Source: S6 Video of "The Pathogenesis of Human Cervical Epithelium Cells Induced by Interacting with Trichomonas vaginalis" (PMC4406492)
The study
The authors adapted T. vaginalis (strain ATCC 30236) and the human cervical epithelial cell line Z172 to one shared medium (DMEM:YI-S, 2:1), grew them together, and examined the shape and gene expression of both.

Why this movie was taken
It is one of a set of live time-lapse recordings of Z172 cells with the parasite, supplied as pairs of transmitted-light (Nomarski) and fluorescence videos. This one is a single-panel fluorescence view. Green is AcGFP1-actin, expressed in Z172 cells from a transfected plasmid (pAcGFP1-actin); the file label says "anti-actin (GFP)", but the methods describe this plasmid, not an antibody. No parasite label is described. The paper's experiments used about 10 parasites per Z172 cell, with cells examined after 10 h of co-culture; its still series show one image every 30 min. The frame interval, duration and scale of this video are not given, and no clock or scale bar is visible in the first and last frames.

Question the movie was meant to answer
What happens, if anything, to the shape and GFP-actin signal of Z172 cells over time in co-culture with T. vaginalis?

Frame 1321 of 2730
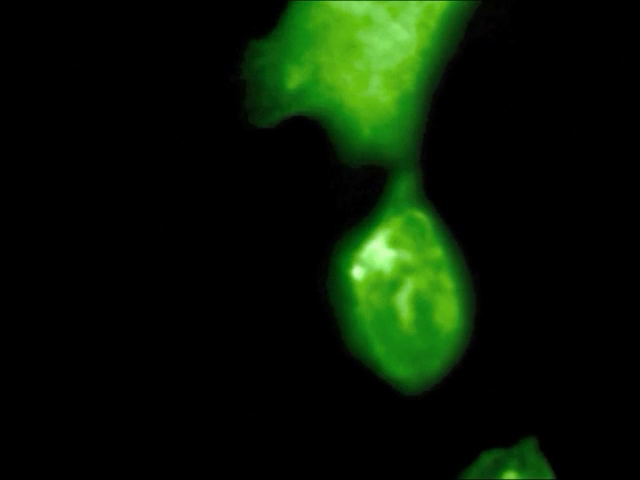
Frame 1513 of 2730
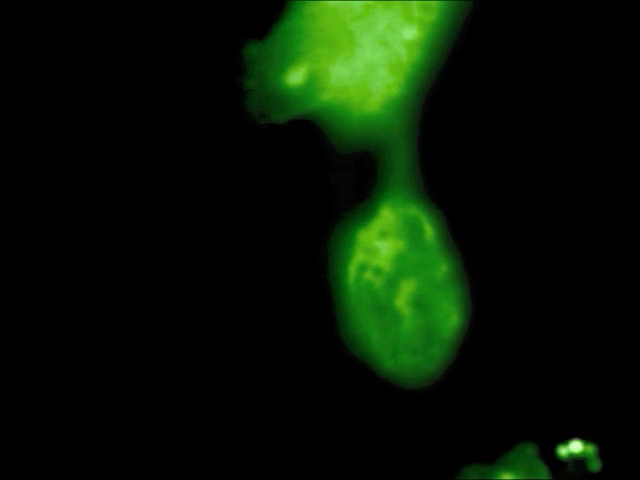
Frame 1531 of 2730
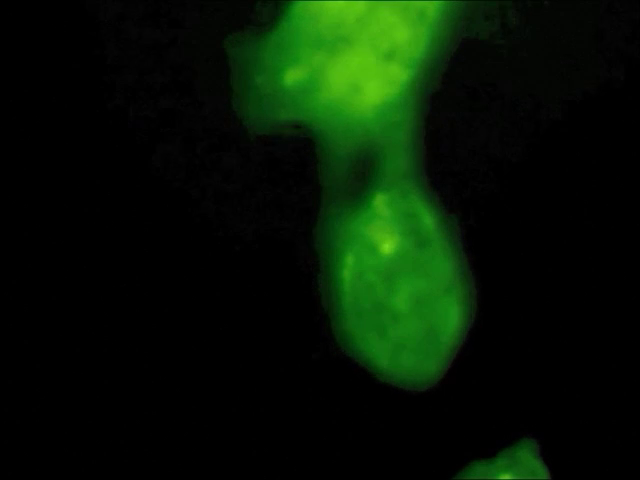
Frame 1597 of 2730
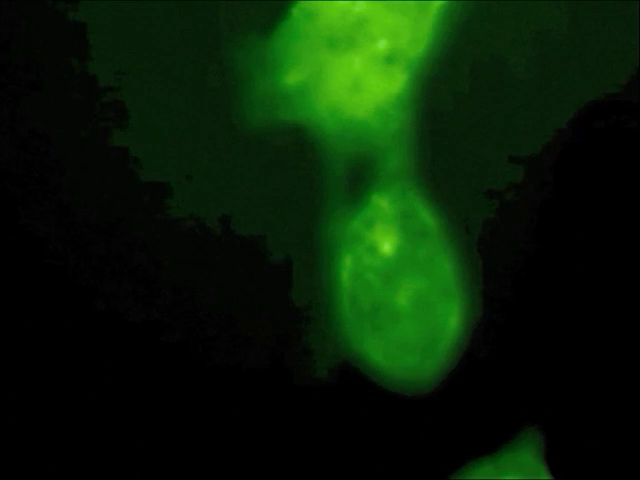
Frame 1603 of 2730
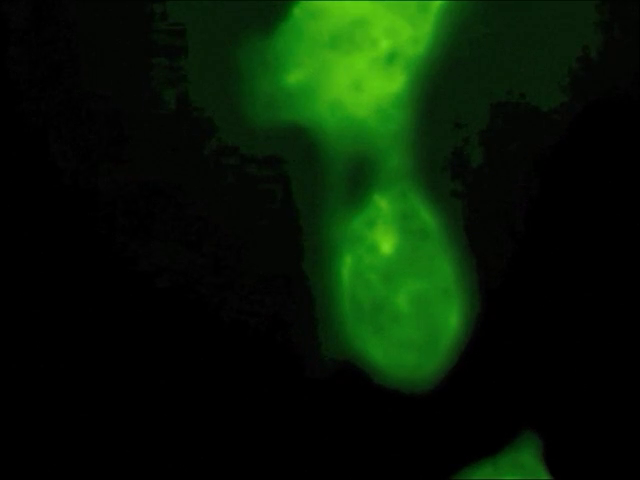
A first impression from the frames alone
The bleb emerges where the densest actin mass had earlier been dismantled, not on the shoulder parasites last pressed. The dense mass fills the outer shoulder at 908-1135, loosens through 1512, and its focus and cortical streak fade by 1813. The bleb is present there at 1885 and keeps growing. The late parasite-associated lobe and granular projection (456-475) were on the opposite side of the strap. In general, blebs form where cortex is weak or poorly attached, so local collapse after excessive actin assembly is a plausible cause. Early parasites near the free corner lay on the dense-actin side, so a very delayed local injury is also possible. One event cannot separate them.

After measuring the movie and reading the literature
Dying cell's blister appears where actin was densest
In one cervical cell dying beside Trichomonas parasites, a large blister grew from the side where actin had earlier been densest, but the one other dense patch that was lost did not blister, so nothing shows that actin loss chose the site.

What speaks against the causal claim comes first. The finding rests on one bleb in one cell. The only other dense peripheral actin patch that could be followed to its loss, in S2 and probably on the upper cell here, fell from about 1.9 to 0.9 times cell level with no bleb there (0 of 1). The tests that would settle cause, many mapped blebs, membrane and myosin or ezrin reporters, and uninfected illuminated controls, cannot be run on these files.

What is seen: a cervical epithelial cell among Trichomonas parasites contracts, gathers bright actin on its upper-left shoulder, turns granular and inflates a blister. Actin is brightest at 105-165 degrees through frames 756-1321, up to 1.66 times the perimeter mean. Nomarski shows a bud on that arc at 1856, growing into a smooth sphere that stays to the end. The location is confirmed.

The history is only partly so. The mass thins gradually, 1.66 to 1.16, by frame 1516. It then drops to 1.01 in one kept step, with changed detail and a larger outline. S1, S2 and S5 have a step at the same frame, so I infer a change of focal plane. S3 and S4 show none, and Nomarski sharpness does not fall, so this is not proven. The future bleb arc was slightly dimmer than the opposite shoulder at 1591-1741, but not at 1811-1861, and a fixed region there was brighter than its mirror. Wide-field images could hide a thin cortical gap.

Late parasite contacts were on the other flank, but at 106-166 parasites sat on the left and upper-left side, so delayed injury remains possible.

The paper already shows what appears to be this bleb, labelled 'necrosis (oncosis)' in Fig 4D. That is my best explanation, about 65%. Swelling pressure and membrane detachment are inferred from general work on necrosis, not measured here. Actin-linked local weakening is possible: in Dictyostelium, myosin gathers before local cortex rupture and blebbing. With a dense arc of about 60 degrees, chance would place a bleb there about once in six (inference).

What is left as new is one spatial coincidence in one dying cell, with a sequence partly shaped by a recording change and an untested cause.

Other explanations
1) Local cortex failure after excessive actin assembly, about 0.15. For: same arc (1 of 1); real decline 1321-1516; slight local deficit 1591-1741; notched, lobed surface there at about 861-1361. Against: 0 of 1 in the S2/upper-cell patch; no deficit at 1811-1861; shoulder ROI brighter than its mirror. A dense arc of about 60 deg gives about 1 in 6 by chance (inference).
2) Delayed injury from early parasite contact, about 0.1. For: parasites on the left and upper-left at 106-166. Against: about 1700 frames of delay, cell reshaping, and early contact over much of the cell.
3) Geometry: the bleb leaves at the angle below the neck, where a thin strand passes the cell, about 0.1. Untested; can coexist with oncosis.
4) Bleb from the upper cell or strap, under 0.05: Nomarski shows it budding at the central cell's outline.
5) Light damage or actin-GFP overexpression: not excluded as the cause of death. A neighbour at the right with no visible GFP also becomes granular and bulges, against a purely GFP-driven effect.

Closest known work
Nearest for the mechanism: PMC9037949 (passages read): in Dictyostelium, myosin gathers in the cortex before local rupture, and blebs form at or next to myosin clusters (51 blebs, 20 cells). Same: contractile build-up precedes cortex loss and a bleb there. Differs: fast motility blebs, myosin measured, healthy amoebae.
PMC4406492 (source, passages and Figs 2-4): same cell and bleb as oncosis; no actin-to-bleb-site relation found in what was read.
PMC3513597 (passages read): review; actin disruption and weakened membrane links precede swelling-driven necrotic blebs. Differs: no rule for site, no parasite.
PMC5709380, PMC7028084 (search abstracts only): weakened cortex size and bleb growth; Arp2/3 loss and blebbing.
PMC9810166, PMC9696988 (search abstracts only): T. vaginalis and host cells; no bleb-site mapping in the text shown.
Left as new: one example, in a parasite-exposed dying epithelial cell, of a bleb on a formerly actin-dense arc. No rule.

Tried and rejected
First polar script gave no output; redone. Automated parasite-contact map rejected: it marks nearly all sectors early and reports left-side contact at 771-901 that is not seen, because Nomarski edge shading counts; contacts were read by eye. Laplacian sharpness did not clearly support defocus. Treating S2's patch and S6's upper cell as two counterexamples was dropped because Fig 4 suggests they are the same cell. The idea that all six movies share one field is an inference: the 366 step is in five movies but not S3, and the 1521 step in four but not S3 or S4. My earlier statement that there was no local deficit before the bleb was too strong and is corrected. Three literature searches only; none showed a direct match.

